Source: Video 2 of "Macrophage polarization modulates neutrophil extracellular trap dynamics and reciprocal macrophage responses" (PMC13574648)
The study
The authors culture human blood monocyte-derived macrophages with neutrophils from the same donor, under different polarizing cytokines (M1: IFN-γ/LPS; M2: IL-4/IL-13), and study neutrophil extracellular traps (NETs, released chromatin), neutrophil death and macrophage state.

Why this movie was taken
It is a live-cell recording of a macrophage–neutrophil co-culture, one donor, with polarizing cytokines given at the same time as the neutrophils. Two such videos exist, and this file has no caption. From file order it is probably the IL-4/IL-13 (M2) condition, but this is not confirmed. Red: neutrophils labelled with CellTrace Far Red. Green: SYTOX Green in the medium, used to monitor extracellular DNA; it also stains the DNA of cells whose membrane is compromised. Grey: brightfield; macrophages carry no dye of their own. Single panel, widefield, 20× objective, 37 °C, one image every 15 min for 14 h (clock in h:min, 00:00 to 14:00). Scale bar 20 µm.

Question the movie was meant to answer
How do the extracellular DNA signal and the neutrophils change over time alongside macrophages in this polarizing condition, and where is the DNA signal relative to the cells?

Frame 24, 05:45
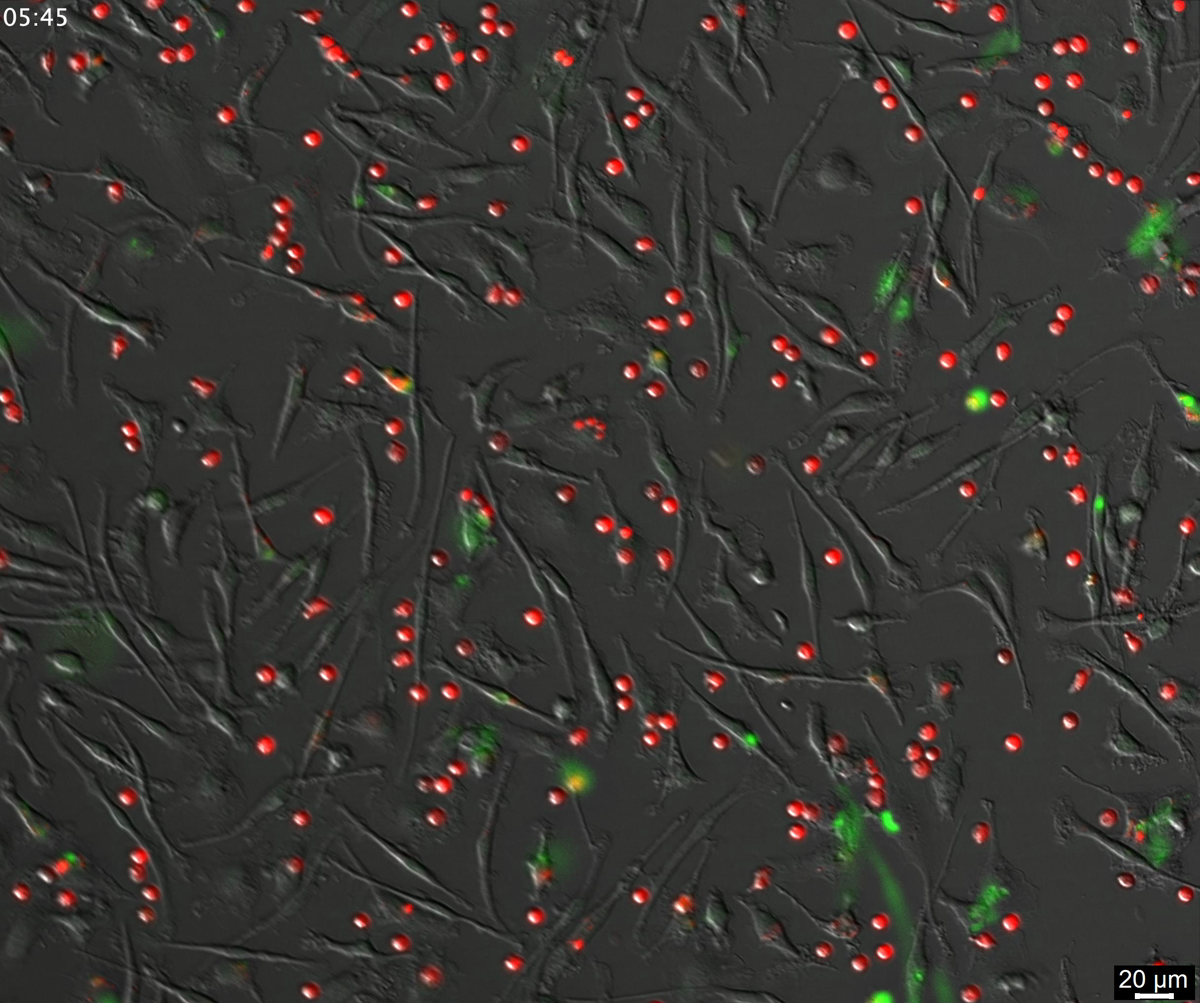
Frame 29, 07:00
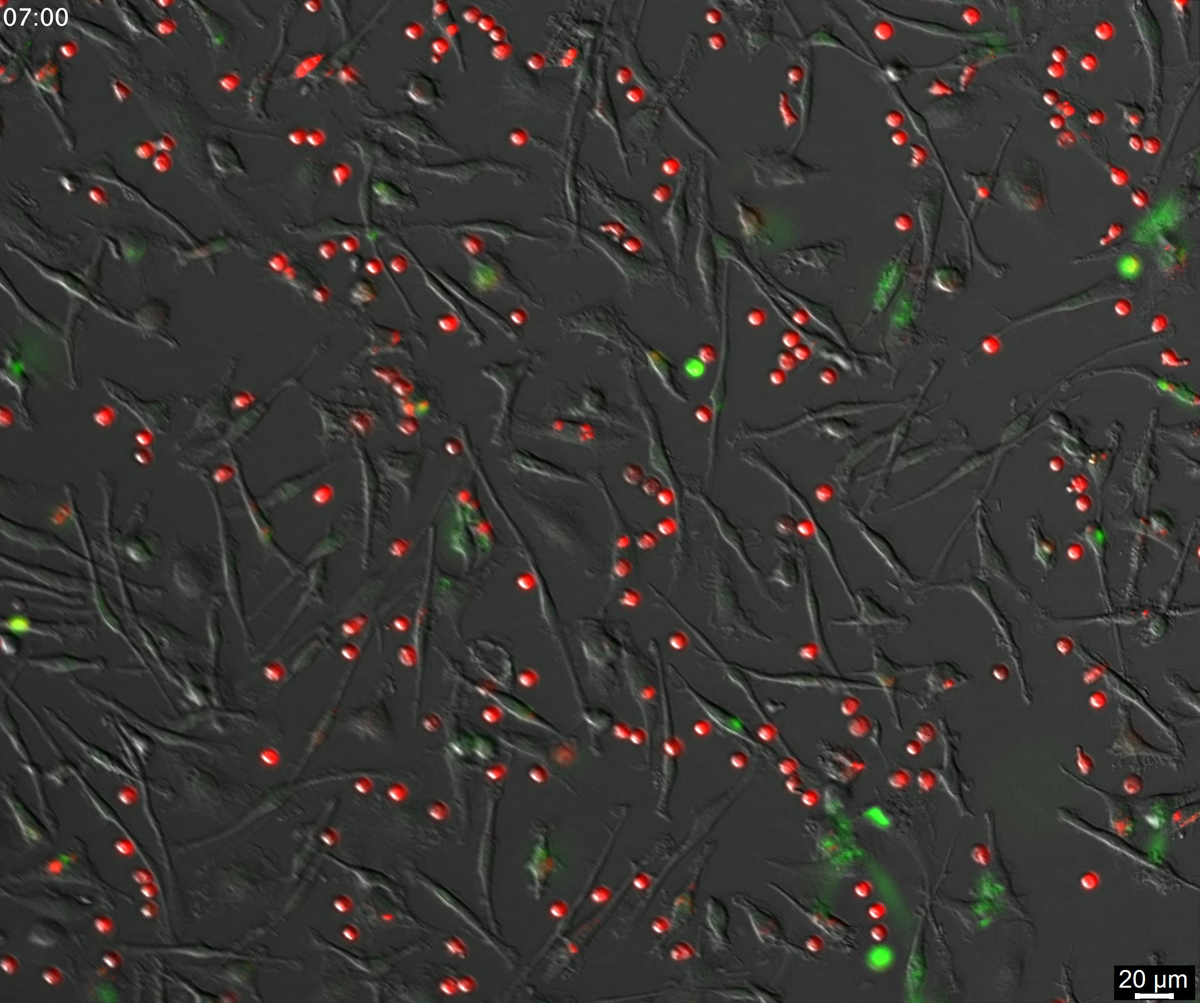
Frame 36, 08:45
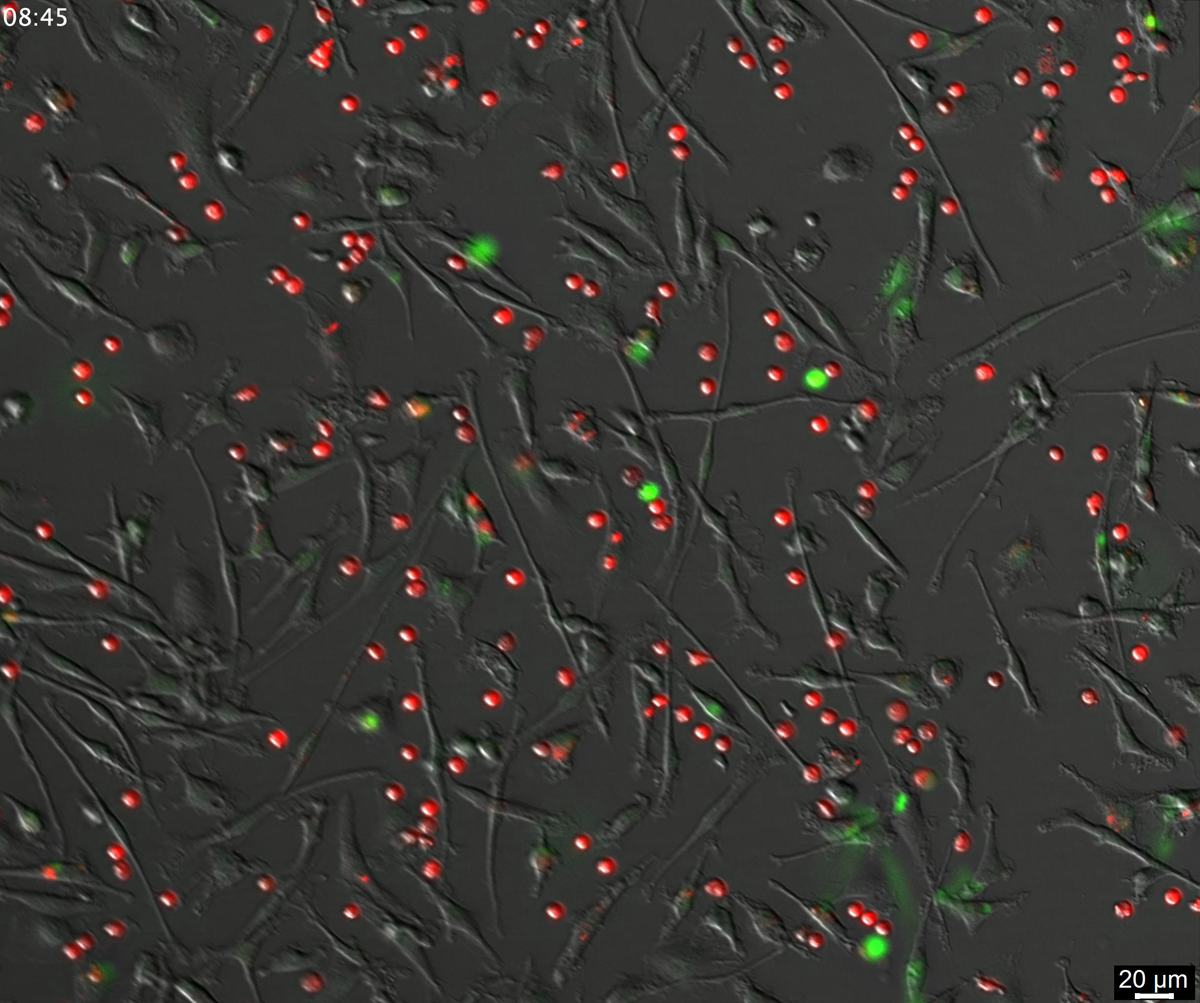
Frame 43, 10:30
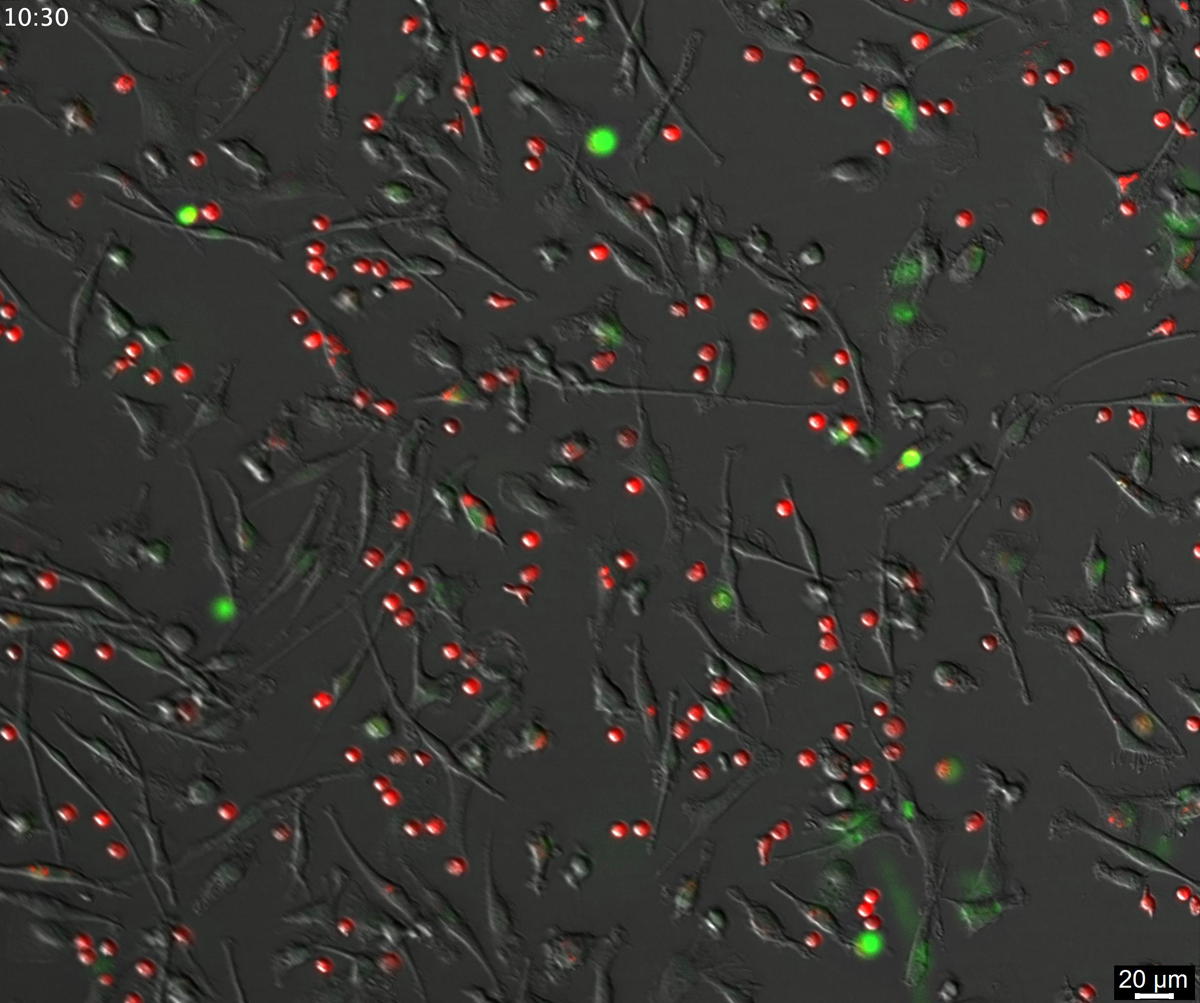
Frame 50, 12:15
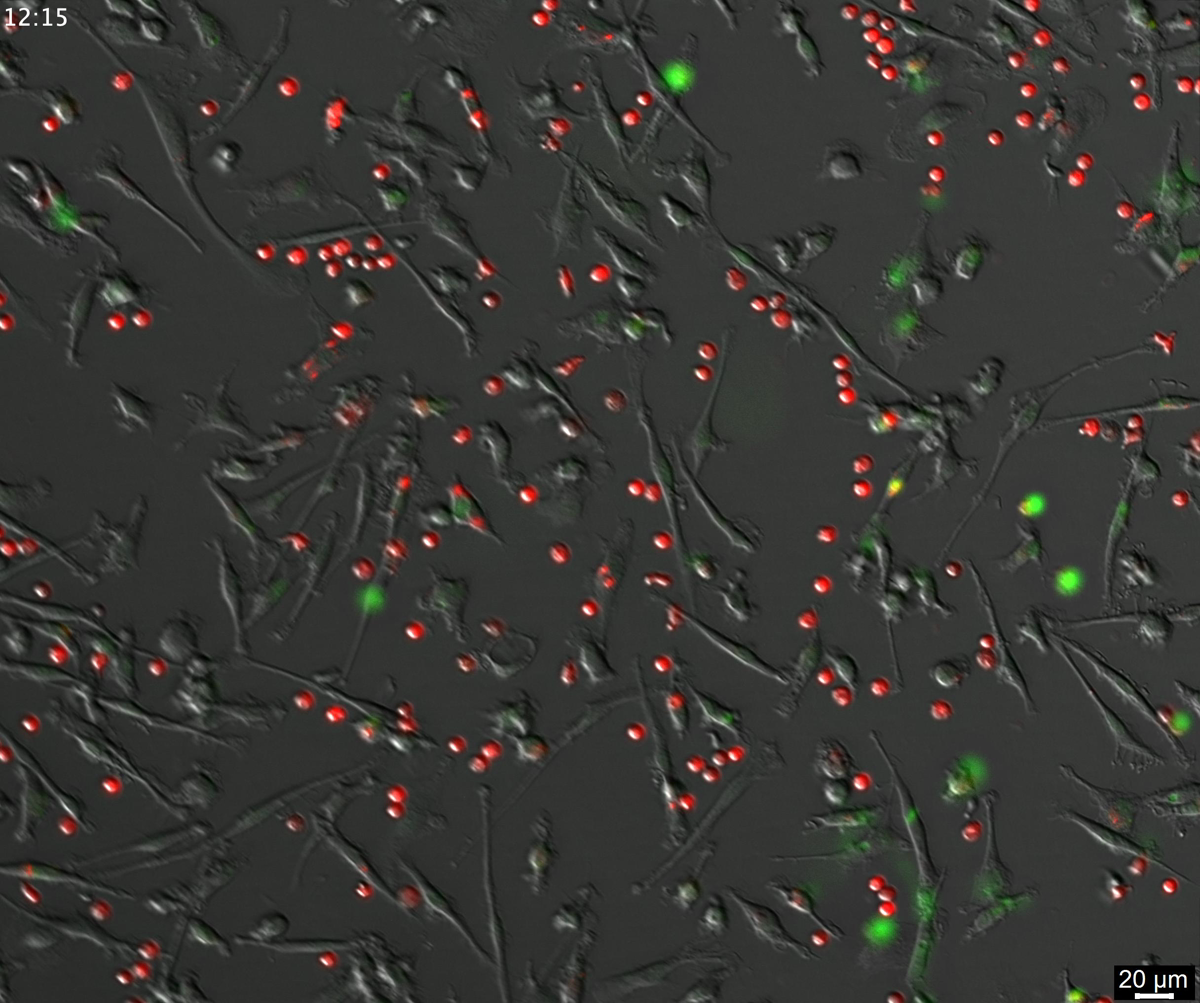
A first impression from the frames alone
A neutrophil stays in a weak-SYTOX state for nearly 2 h, then its DNA signal jumps as a macrophage process touches it. Seen: the cell keeps CellTrace with a dim, slightly offset SYTOX haze from about 08:45 to 10:30 in nearly the same place. At 10:45 SYTOX is more than fourfold higher, with a macrophage process at the cell, and the DNA spreads to about 20 µm. Established: NET-like death includes chromatin decondensation before final membrane rupture, and partly leaky cells admit little dye. Inference: macrophage contact may mechanically finish off a dying neutrophil, or the process may simply arrive at the time of spontaneous rupture. A single example cannot separate them, and the early haze may be neighbouring DNA or defocus.

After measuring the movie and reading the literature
Slowly leaking neutrophil bursts as macrophage arrives
One dying neutrophil swelled and slowly took up a DNA dye for more than two hours, then became about four times brighter and lost its outline in the same 15-minute interval in which a macrophage arm reached it; this is a single cell, and whether the touch caused the burst cannot be told.

Whether the macrophage caused the burst cannot be tested here: the full sequence occurs in one cell in two movies, frames are 15 min apart, and my contact measure fails to discriminate, since 87% of 1,502 dark-neutrophil observations also score as near macrophage-like texture.

What is seen is solid. A CellTrace-labelled neutrophil at lower right shows no green above background at 07:30. From about 08:15 a green cap appears on one side and rises, with a dip at 09:45, about fivefold by 10:30. So the state is a growing leak, not a constant dim one. Green widens from about 7 to 14 um, and brightfield shows one pale swollen body holding both colours, against a separate out-of-focus object. At 10:45 green rises at least 3.6-4.3-fold, the outline disappears and the signal spreads to 19-22 um. A nearby inclusion and the field mean do not jump, so focus and display are excluded.

A process ends on the cell in that same frame, and the macrophage later rounds on the remnant and carries the green mass. But a macrophage also abuts the weak cell at 10:00 and 10:15 without a jump, and earlier the cell rests at the margin of a spread macrophage.

The companion movie has one cell with the same one-sided slow rise, 2.1k to 78k over 3.25 h, with no visible touch. Contact is therefore not needed to become bright. That cell has no step and stays a compact ball, which leaves room for contact affecting the moment and form of release. Of 18 in-place brightening events, only two had weak green beforehand: the target and Video1 #43, which was weak for about one frame and also had macrophages beside it. With nearness so common, this says little. Four no-contact examples that I first cited fail the same rule and are withdrawn.

Known biology covers most of it: in NETosis neutrophils swell, soften, lose membrane tension and rupture without any macrophage (PMC6138659). Softening makes mechanical finishing plausible, not shown. Without a marker, secondary necrosis remains possible.

The source text has no single-cell rupture or contact analysis; its figure images could not be opened. Its Transwell data show that contact is not required for NET-associated events. Searches found no report of contact-triggered rupture.

Conclusion: observation confirmed with corrections in one cell; cause untested, coincidence or attraction favoured. The test is 30-60 s imaging of many weakly stained neutrophils with and without macrophage contact.

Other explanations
1. Spontaneous rupture, with macrophage present by chance or attracted: about 0.7. For: nearness for 8 of 10 weak frames and for 87% of dark-neutrophil observations, published spontaneous course. Against: exact coincidence within one frame.
2. Contact advances rupture: about 0.25-0.3. For: coincidence, change from ball to asymmetric spread. Against: earlier harmless touches, n=1, order within 15 min unknown.
3. Separate out-of-focus DNA: about 0.04. The cap follows the cell, changes side, and lies inside one outline.
4. Focus or display change: about 0.02.
5. Macrophage only pulls already released DNA into focus and spreads it: about 0.1 as contributor. Wide-aperture green stays 71-96k in f44-48 and f50 (33k at f49); clipping limits this.
6. Secondary necrosis rather than NETosis: about 0.35; no marker to decide.
(1, 2 and 5 concern the jump; 6 concerns the death type; they are not exclusive.)

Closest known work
Nearest, opened in passages: PMC6138659. Single-cell NETosis: chromatin swells to the membrane, the cell rounds, then the membrane ruptures (56, 82, 116 min with PMA); cells soften 1.5 to 0.3 kPa, membrane tension falls 77%; cells touching a cantilever push on it until they rupture. Same: swollen round cell, abrupt release after a long phase. Differs: PMA, no macrophage, no test that contact advances rupture. Left as new: only the one-cell coincidence of the jump with a macrophage touch, and a long graded dye entry before it.
PMC5529471, opened in passages: SYTOX area 35-68 um2 for permeable cells, >68 um2 for NETs. Our cell passes 68 um2 before the step, so area alone does not separate the states here.
Not opened, abstracts only: PMC10657445 and PMC10307626 (NINJ1 and membrane rupture), PMC10445685 (macrophage clearance of NETs). Searches found no direct report of contact-triggered rupture of a dying neutrophil; absence in a title/abstract search is weak evidence.

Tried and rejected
Withdrawn: in my first draft I cited main #17, #37 and Video1 #63, #73 as brightening without contact. None of the four passes the strict in-place rule (exactly one red cell within 18 px and within 40 px one frame earlier, not already bright), so their identity is unsafe and they are not counted.
Strict rule: 18 in-place events of 158 (5 main including the target, 13 Video1). Two of 18 had weak green beforehand (the target and Video1 #43). By eye many of the 18 have macrophages at the cell, while several without look like drifting bright balls that passed the rule (main #41, Video1 #9, #29, #52); I give no contact rate.
Contact proxy (brightfield texture round the cell): 87% of 1,502 dark-neutrophil observations pass 25 px and 78% pass 60 px, so it does not discriminate contact.
All newly bright objects: 80 main, 78 Video1; only 44 and 57 have a red cell within 35 px before.
Weak tracks >=5 frames: by eye nearly all except the two named are macrophages with cargo or neighbours of bright DNA; Video1 track 41, at the edge, was doubtful and not pursued.
Values at f33 (neighbour), f40 and f48-49 (centring, focus) were not used for the step.

